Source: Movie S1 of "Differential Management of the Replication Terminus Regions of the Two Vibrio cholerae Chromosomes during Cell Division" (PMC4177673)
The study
Vibrio cholerae has two circular chromosomes. The authors ask how the replication terminus region of each one is positioned and handled as the cell divides, and what the protein MatP, which organises the terminus regions, contributes. They use snapshots, time-lapse microscopy and a genetic recombination assay.

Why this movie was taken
It follows dif2, the dimer resolution site in the terminus region of chromosome II, in living wild-type (MatP-containing) cells growing on a thin 1% agarose layer at 30°C. Red appears to be the phase-like image calculated from bright field, showing cell bodies; green or yellow spots appear to be the fluorescent dif2 label (probably yGFP-ParB bound to a parS site beside dif2; the tag is not stated for this movie). Several cropped boxes on black show separate examples; not all boxes are present at all times. Images were taken every 30 s and are played at 4 per second; the file repeats many frames. No clock or scale bar is visible in the frames seen.

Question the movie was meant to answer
How do the dif2 copies move relative to each other and to the cell middle as cells grow and divide?

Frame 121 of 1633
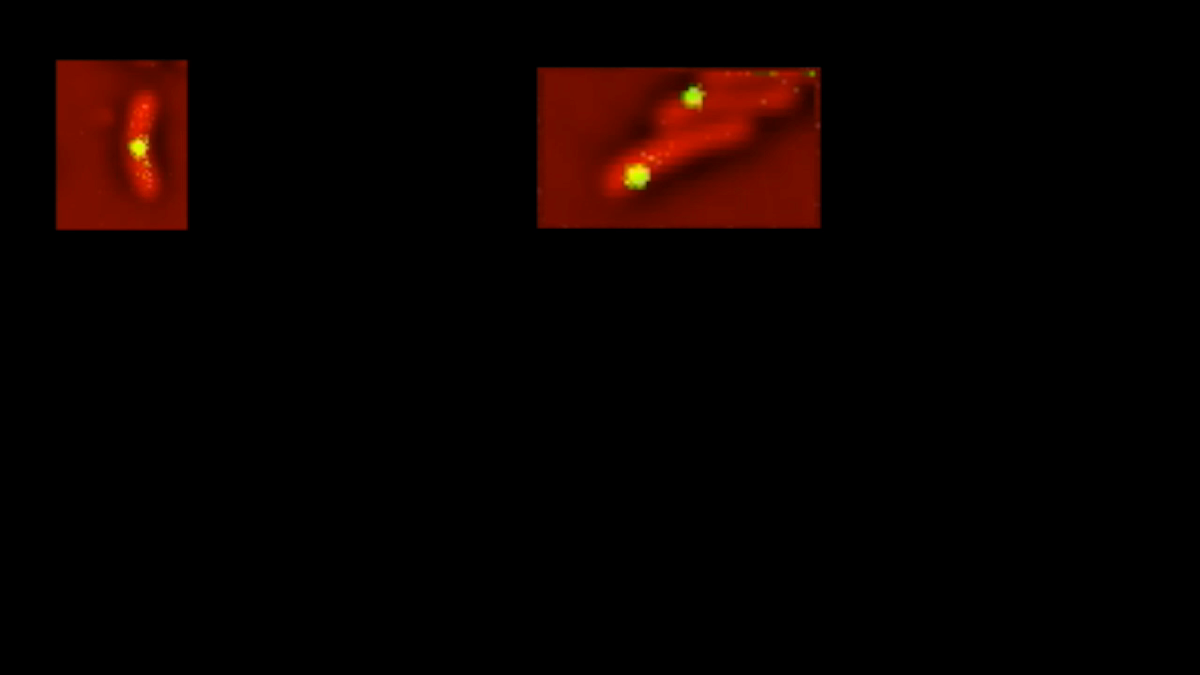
*Vibrio cholerae* is a curved rod that must copy two circular chromosomes and give one of each to both daughters. dif2 lies in the terminus of chromosome II, where replication ends, so its sisters are among the last parts of that chromosome to be duplicated and separated. If recombination has fused the sisters into a dimer, XerC and XerD cut and rejoin DNA at dif2, normally with help from FtsK, the DNA pump at the division septum. Separation therefore has to be coordinated with division. MatP binds matS sites in the terminus; in *E. coli* it also links this region to the division machinery and holds sisters together at mid-cell. These MatP-containing cells test when dif2 copies part and where they go.

The isolated cell is at a stage before visible separation: its single dif2 focus sits close to mid-cell, and its outline shows no clear constriction. One focus may be one copy, or two sisters too close to resolve. In the other group, a cell carries its dif2 focus near one pole, and a neighbour's focus also lies toward an end. Polar dif2 would fit recently born cells that keep the terminus at the new pole, but without their division history that remains a guess.

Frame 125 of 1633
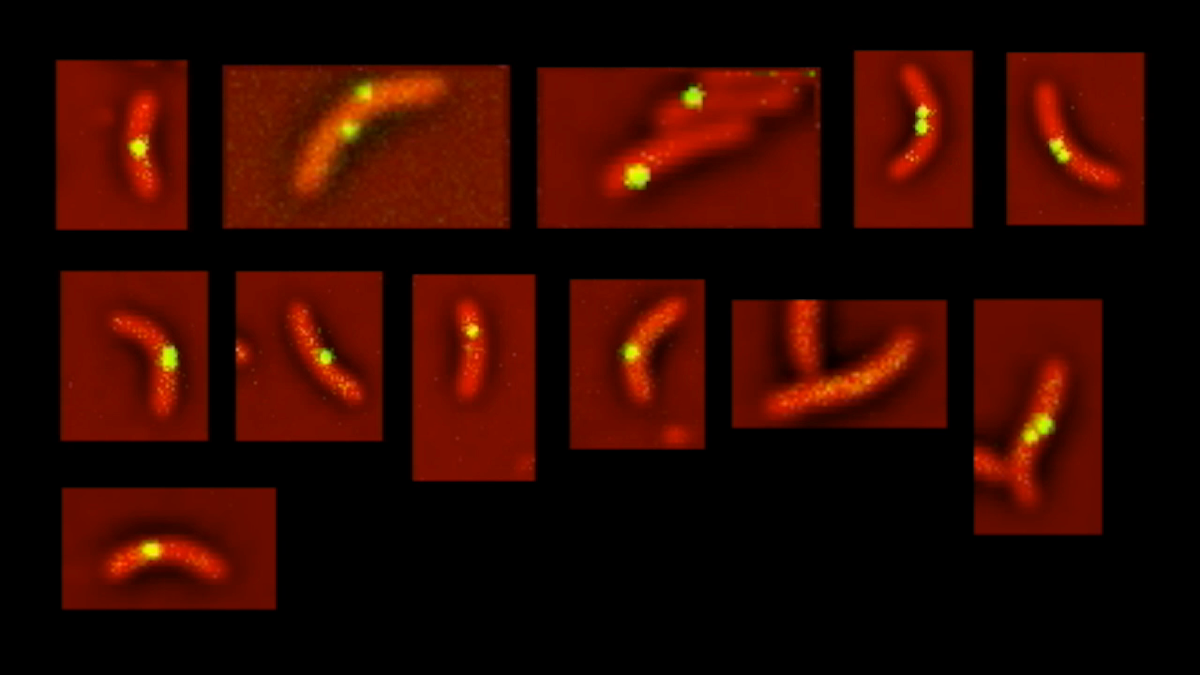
The two groups already in view still show the image they showed before, with one dif2 focus near mid-cell and others toward cell ends, so this short interval cannot show whether dif2 moves. The other cells are newly displayed examples, and their differences are not changes within one cell.

Together they sample several dif2 arrangements. Some cells hold one focus near mid-cell, others one off-centre, which could be younger cells whose terminus has not yet reached the middle. Three cells carry two touching foci near mid-cell, and another has an elongated focus there, probably sisters just becoming resolvable. In the longest-looking cell the two copies are clearly apart but still flank the middle. None of these cells shows an obvious constriction, so dif2 copies can become distinct before division is visible in the outline. Their closeness fits MatP-aided retention at mid-cell, but recent replication alone could explain it. One cell lacks a clear focus, perhaps because its label is weak or out of focus.

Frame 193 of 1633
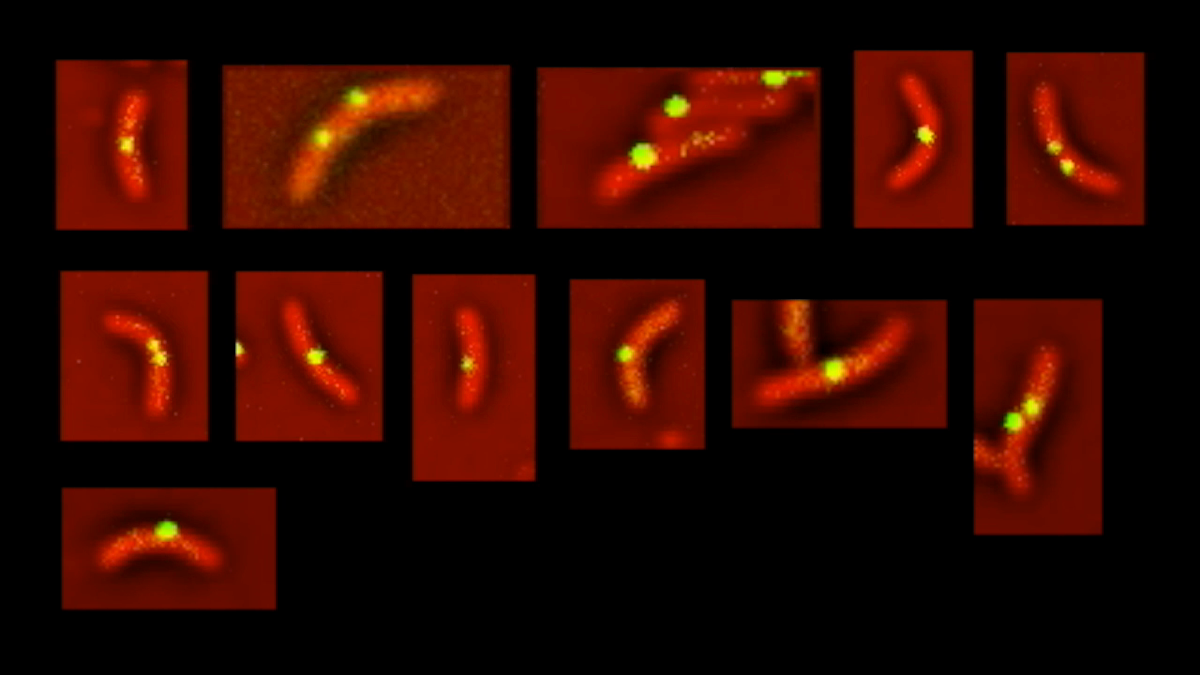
The terminus of chromosome II is being brought to mid-cell and kept there, while its sister copies repeatedly part and rejoin. In two cells an off-centre dif2 focus reaches the middle and stays, late in one and early in the other, and a focus near a pole moves inward. This supports the earlier guess that off-centre foci mark younger cells. Inward movement probably accompanies replication and nucleoid reorganisation; capture by the division machinery could then retain dif2.

Separation is not a one-way step. One touching pair becomes a single focus, and another pair merges, stretches and resolves again. Recently copied sisters may therefore remain mobile and loosely held together, plausibly by MatP or leftover DNA links, although cell tilt can also hide a pair. Elsewhere a pair stays resolved, and the longest-looking cell's copies move somewhat farther apart, still without obvious constriction. The cell that lacked a focus now has one at mid-cell, probably previously undetected.

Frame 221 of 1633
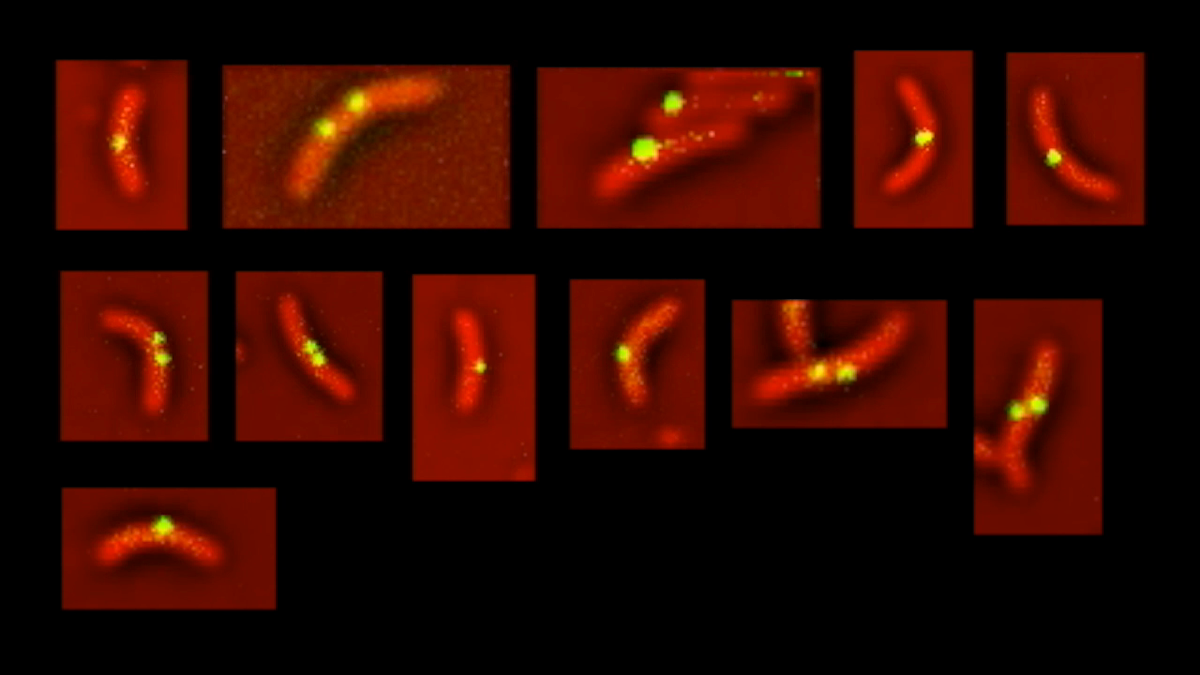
The sister dif2 copies are moving back and forth around mid-cell rather than being steadily driven apart. In the sharply bent cell, the touching pair opens to a clear gap, holds it over several time points, then draws together again. In the longest-looking cell, the well-separated copies also move closer, so their earlier widening was not committed segregation. Another pair collapses into a single focus and stays that way.

Meanwhile, two cells with one mid-cell focus resolve it into two, and a third cell's pair fuses, stretches and reappears lying across the cell's width. That crosswise arrangement argues against sustained pulling toward opposite poles at this stage. Recoil after a visible gap fits a flexible link or shared confinement, plausibly through MatP and the division machinery, though leftover DNA links could do the same and rotation in depth may contribute to brief mergers. Single foci elsewhere remain near mid-cell, and no clear constriction is visible yet.

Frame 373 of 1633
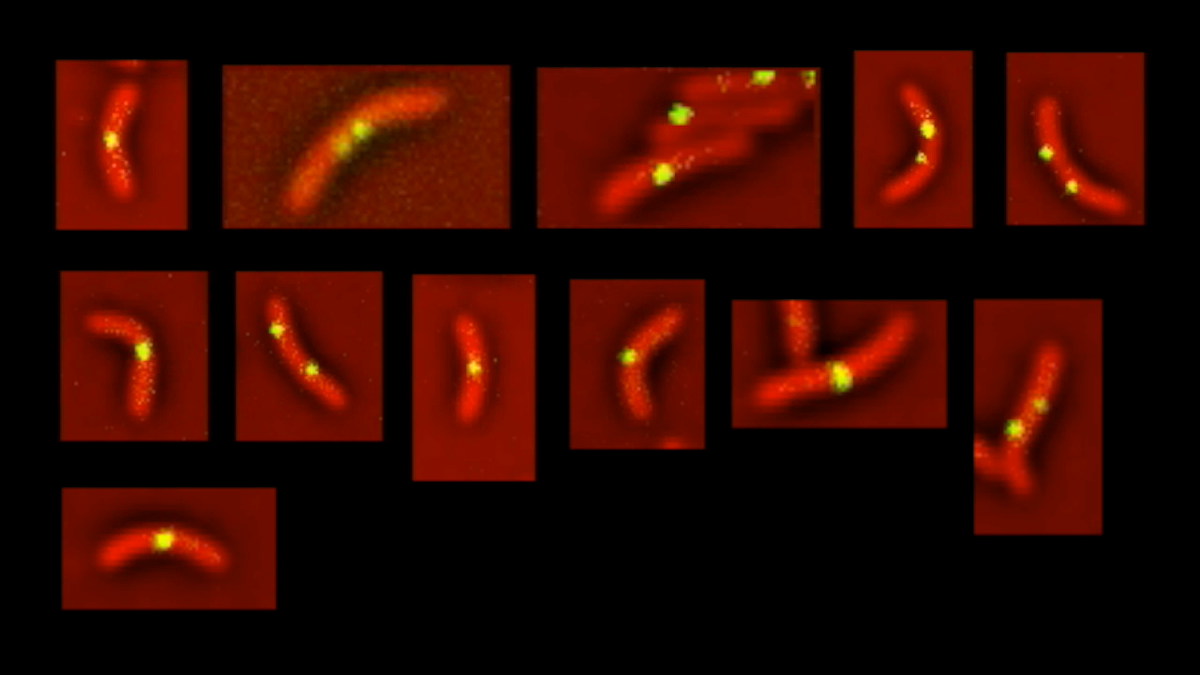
Sister dif2 copies are now taking two courses: sustained separation in some cells and continued retention at mid-cell in others. In two cells, a single mid-cell focus resolves into two and the gap then widens without closing again. In a third, a touching pair opens progressively, but unequally: one copy stays near the middle while the other travels well toward a pole. Such persistent spreading differs from the earlier recoil and suggests that the link between these sisters has loosened or been lost, probably as the nucleoids pull apart.

Elsewhere cohesion or shared confinement still wins. The longest-looking cell's copies merge for several time points before just resolving again, another well-spaced pair draws together into one compact signal, and the sharply bent cell's pair stays merged. Such reunions weaken the idea that a visible gap means irreversible release. MatP could supply the retention, but without a mutant this remains a guess. No cell shows clear constriction, so separation can precede visible division.

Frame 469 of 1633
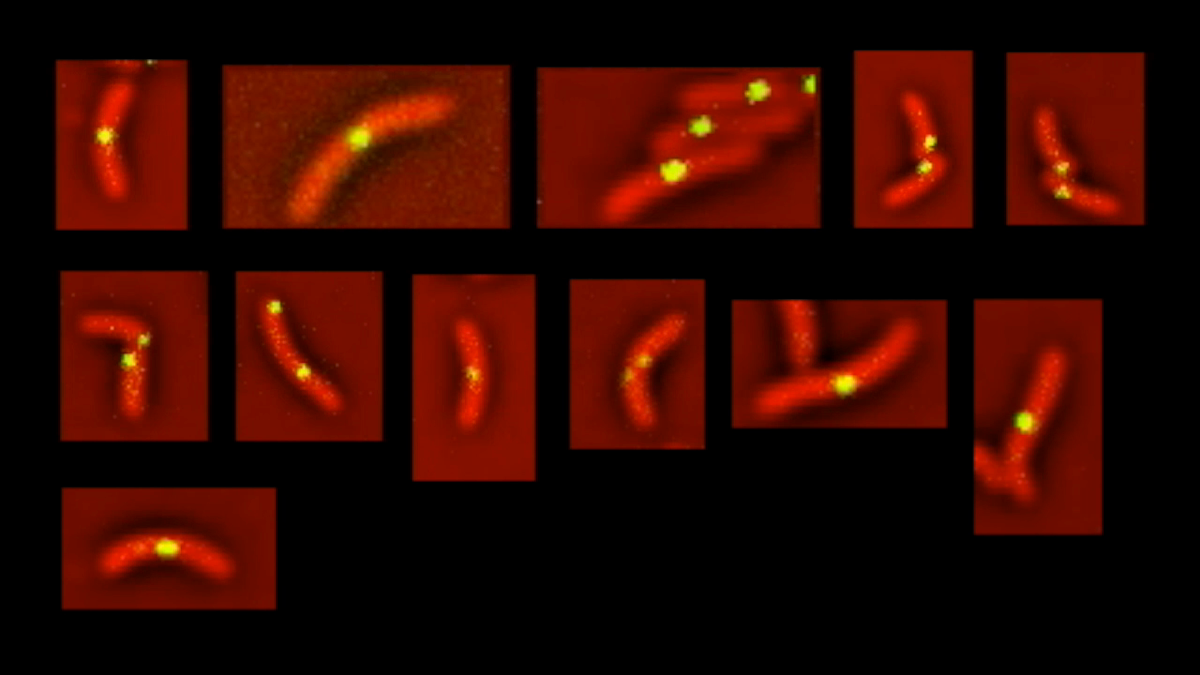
Division now reaches the dif2 region in at least two cells, and it places one copy on each side of the septum. In both, the well-resolved sisters stay in opposite halves. A sharp notch and bend then appear between them, probably as the envelope pinches and the daughters begin to hinge apart. The copies do not run to the old poles: they lie close to the division site, nearer each other than before. Each daughter would therefore inherit dif2 near its new pole, which supports the earlier guess about polar foci in newborn cells. MatP or the septal machinery could hold them there after the sisters have parted.

One correction: the unequal spreading I called persistent was reversible, because that cell's outer copy returned close to its sister before moving out again to the pole. Elsewhere, one spaced pair turns crosswise and collapses to a single focus, while another mid-cell focus resolves into two. Reunion therefore continues in cells without clear constriction.

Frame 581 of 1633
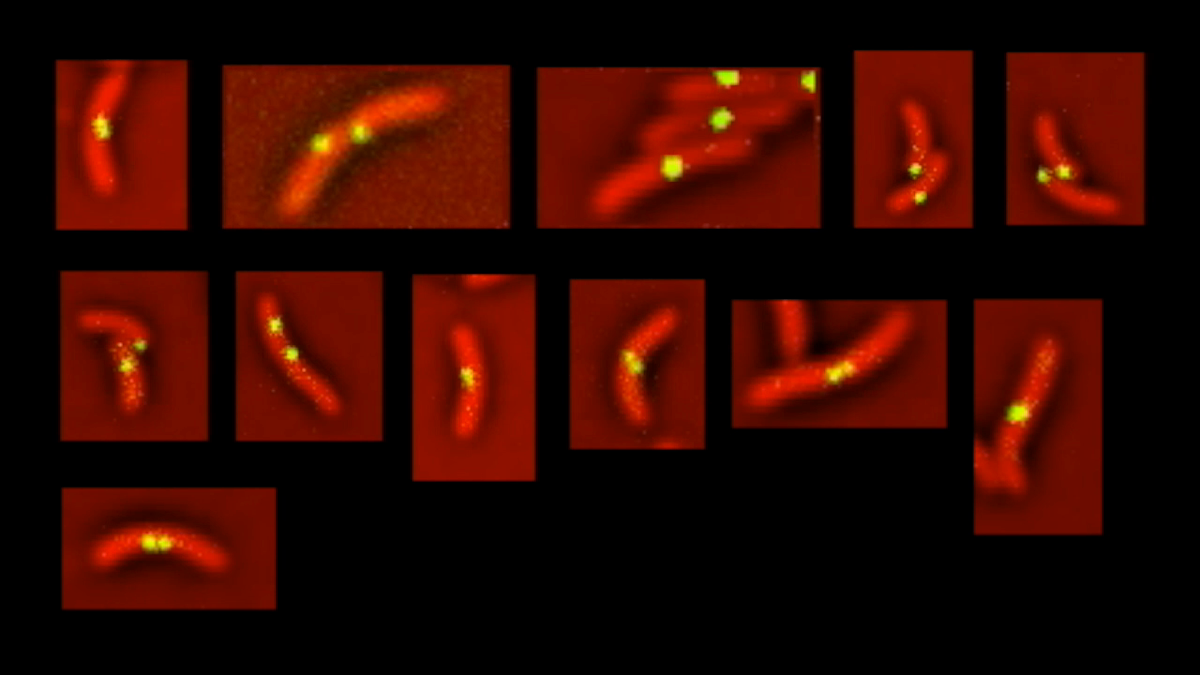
Division is finishing in the cells that had pinched, and each daughter keeps one dif2 copy near its new pole. In two of them the daughters' new ends now slide past each other rather than just hinging, so cytoplasmic separation is probably complete. One pair still holds dif2 at both new ends. In the other, one daughter's copy has just moved inward from its new end, a late step that may begin the return to mid-cell seen in younger cells. Release from septal or MatP-dependent retention could allow this, but it needs to persist to be convincing.

Cells without clear constriction still shuttle their sisters. In the longest-looking cell the merged mid-cell focus resolves again, and its copies narrow their gap before widening it. The isolated cell of the first frame is slower: it keeps a single mid-cell focus, which only starts to elongate at the end of the interval. The copy that had reached a pole retreats toward its sister, so even that distance did not mark committed segregation. Other pairs split, merge and partly reopen around mid-cell, consistent with flexible tethering or shared confinement.

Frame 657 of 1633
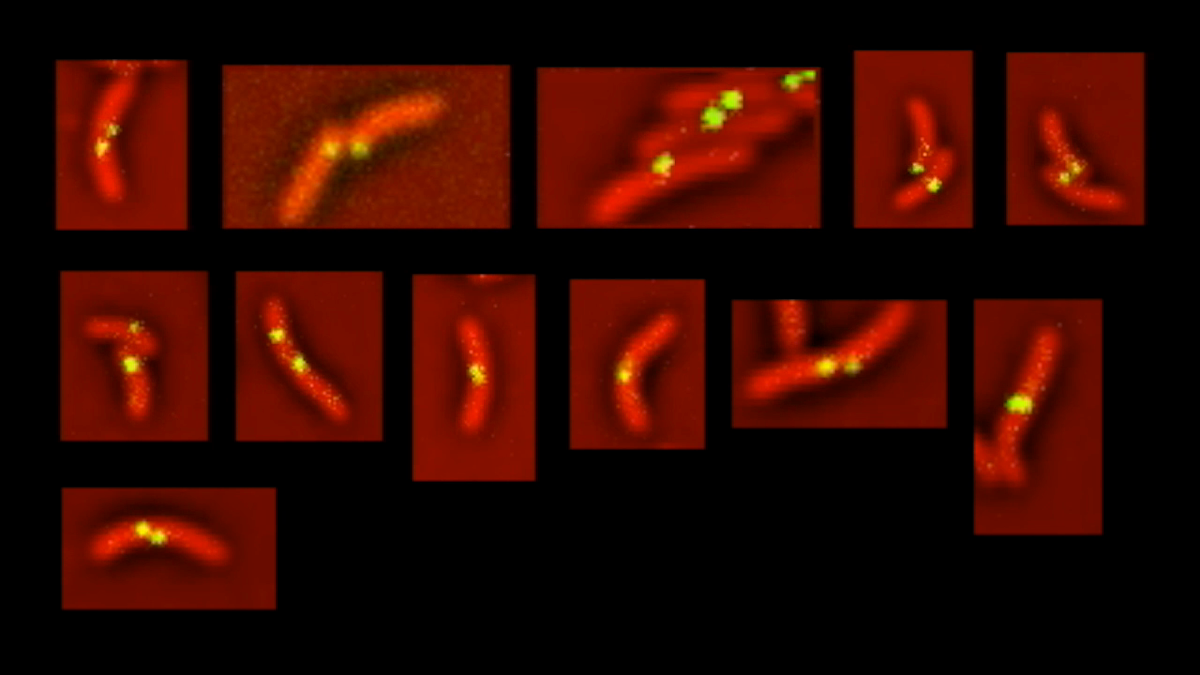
The longest-looking cell now enters division with one dif2 copy on each side of the forming septum. Its resolved sisters draw closer and reopen while the outline is smooth; then a notch cuts between them and the cell bends there, leaving each copy beside a prospective new pole. This is a further case of dif2 staying close to the division plane until constriction. The isolated cell of the first frame is only now resolving its sisters: its mid-cell focus splits, remerges and splits again, with no constriction.

After division, the inward step seen earlier persists: that daughter's copy stays away from its new end, and its sister cell's copy now also leaves the pole. Retention there therefore seems temporary, perhaps ending as septal or MatP contacts release and the nucleoid reorganises. In the other two divided pairs, the copies remain near the new poles as the daughters slide past each other.

Unconstricted cells still show reversible separation: two pairs merge and reopen, one of them from a clear gap, and another pair nearly closes before respacing. This still fits loose tethering or shared confinement rather than steady pulling.

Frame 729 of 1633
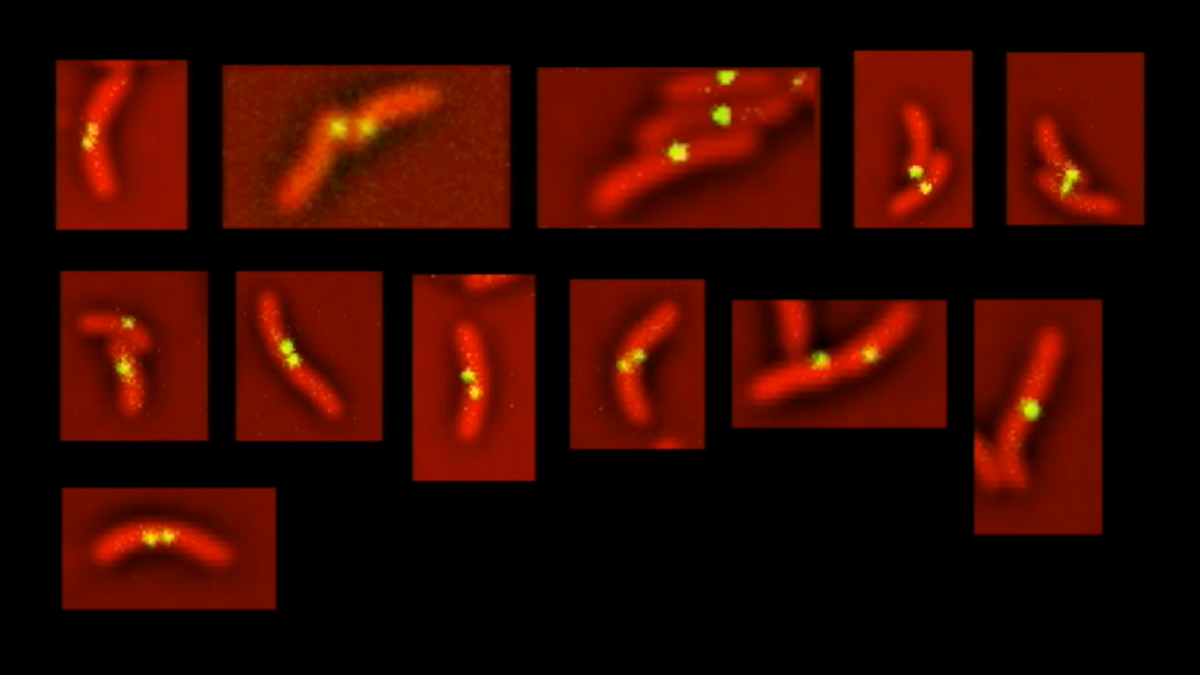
In the notched, longest-looking cell the sister dif2 copies draw together into one signal at the constriction, reopen crosswise, then end on opposite sides again. Two readings fit. The septum may still be open enough for the sisters to meet, with a remaining tether or shared hold drawing them in. Alternatively the cell has already been cut: its halves are kinked and beginning to step sideways, and in E. coli separated daughters reorient and slide along each other (PMC5391129). Each copy would then sit at the tip of its own new end, and the merger would be closeness across two envelopes. The crosswise arrangement, one copy at each protruding tip, favours this second reading, so a meeting of sisters inside one cell is not established.

Among unconstricted cells, the long cell lying against a neighbour spreads its pair step by step to either side of the middle without visible pinching. Another cell does the opposite, its off-centre copy returning until it nearly touches its mid-cell sister. Two single mid-cell foci resolve; one pair then narrows its gap, while the other remerges before parting. One close pair becomes a single focus and stays so. This variety still favours loose tethering over steady pulling.

Most divided cells keep dif2 near their new ends, but in the crowded group one focus shifts farther inward, as expected for its return to mid-cell.

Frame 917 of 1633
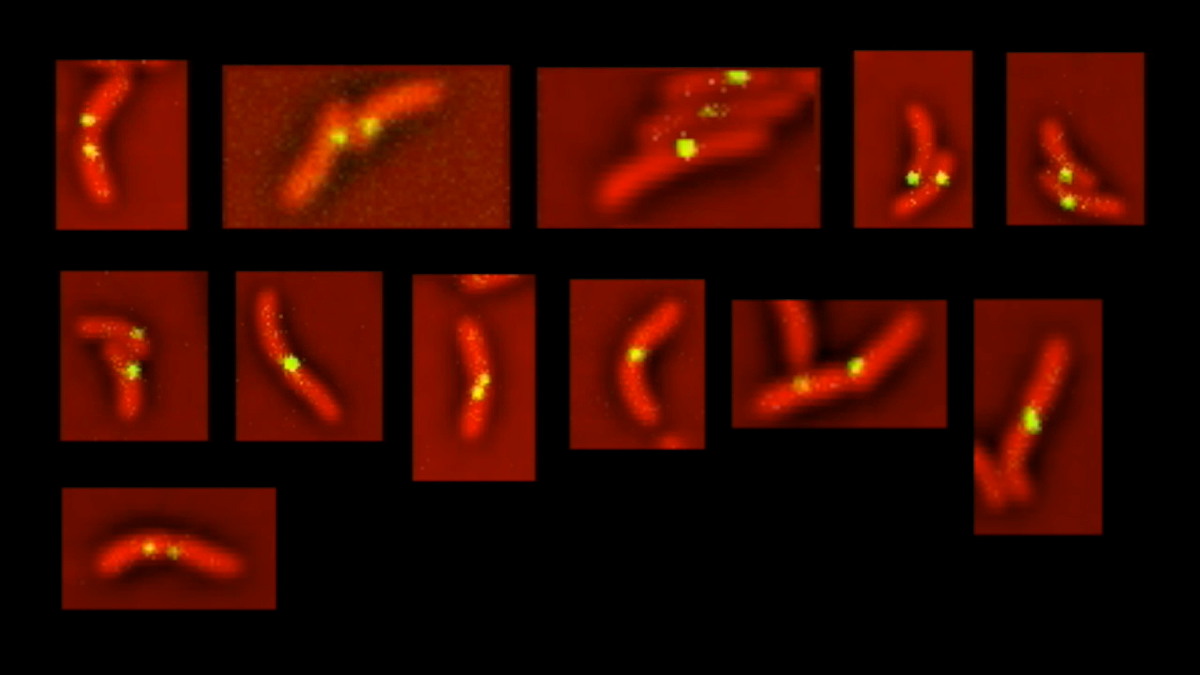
The daughters of the longest-looking cell keep their dif2 copies apart: one stays on each side of the deepening notch while the new ends shift past each other. The copies approach closely several times but resolve again, each near a new pole, so a closed or closing septum has probably isolated them.

In already divided pairs, dif2 mostly stays near the new ends. In the pair where both copies had moved inward, one drifts back toward its new end, so that step was not a committed return to mid-cell; its sister remains inward.

Undivided cells still allow reunion. One mid-cell pair merges and stays merged, although those sisters had earlier been almost half a cell apart. In one of the remaining bent cells a pair fuses, reopens crosswise and fuses again. Two other pairs repeatedly close before reopening. The isolated cell of the first frame moves the other way at the end of the interval, its close pair opening to a clear gap. The long cell's copies narrow and widen twice; its bend then sharpens near one copy, but no clear notch separates them. Before septum closure, loose tethering or shared confinement still fits best.

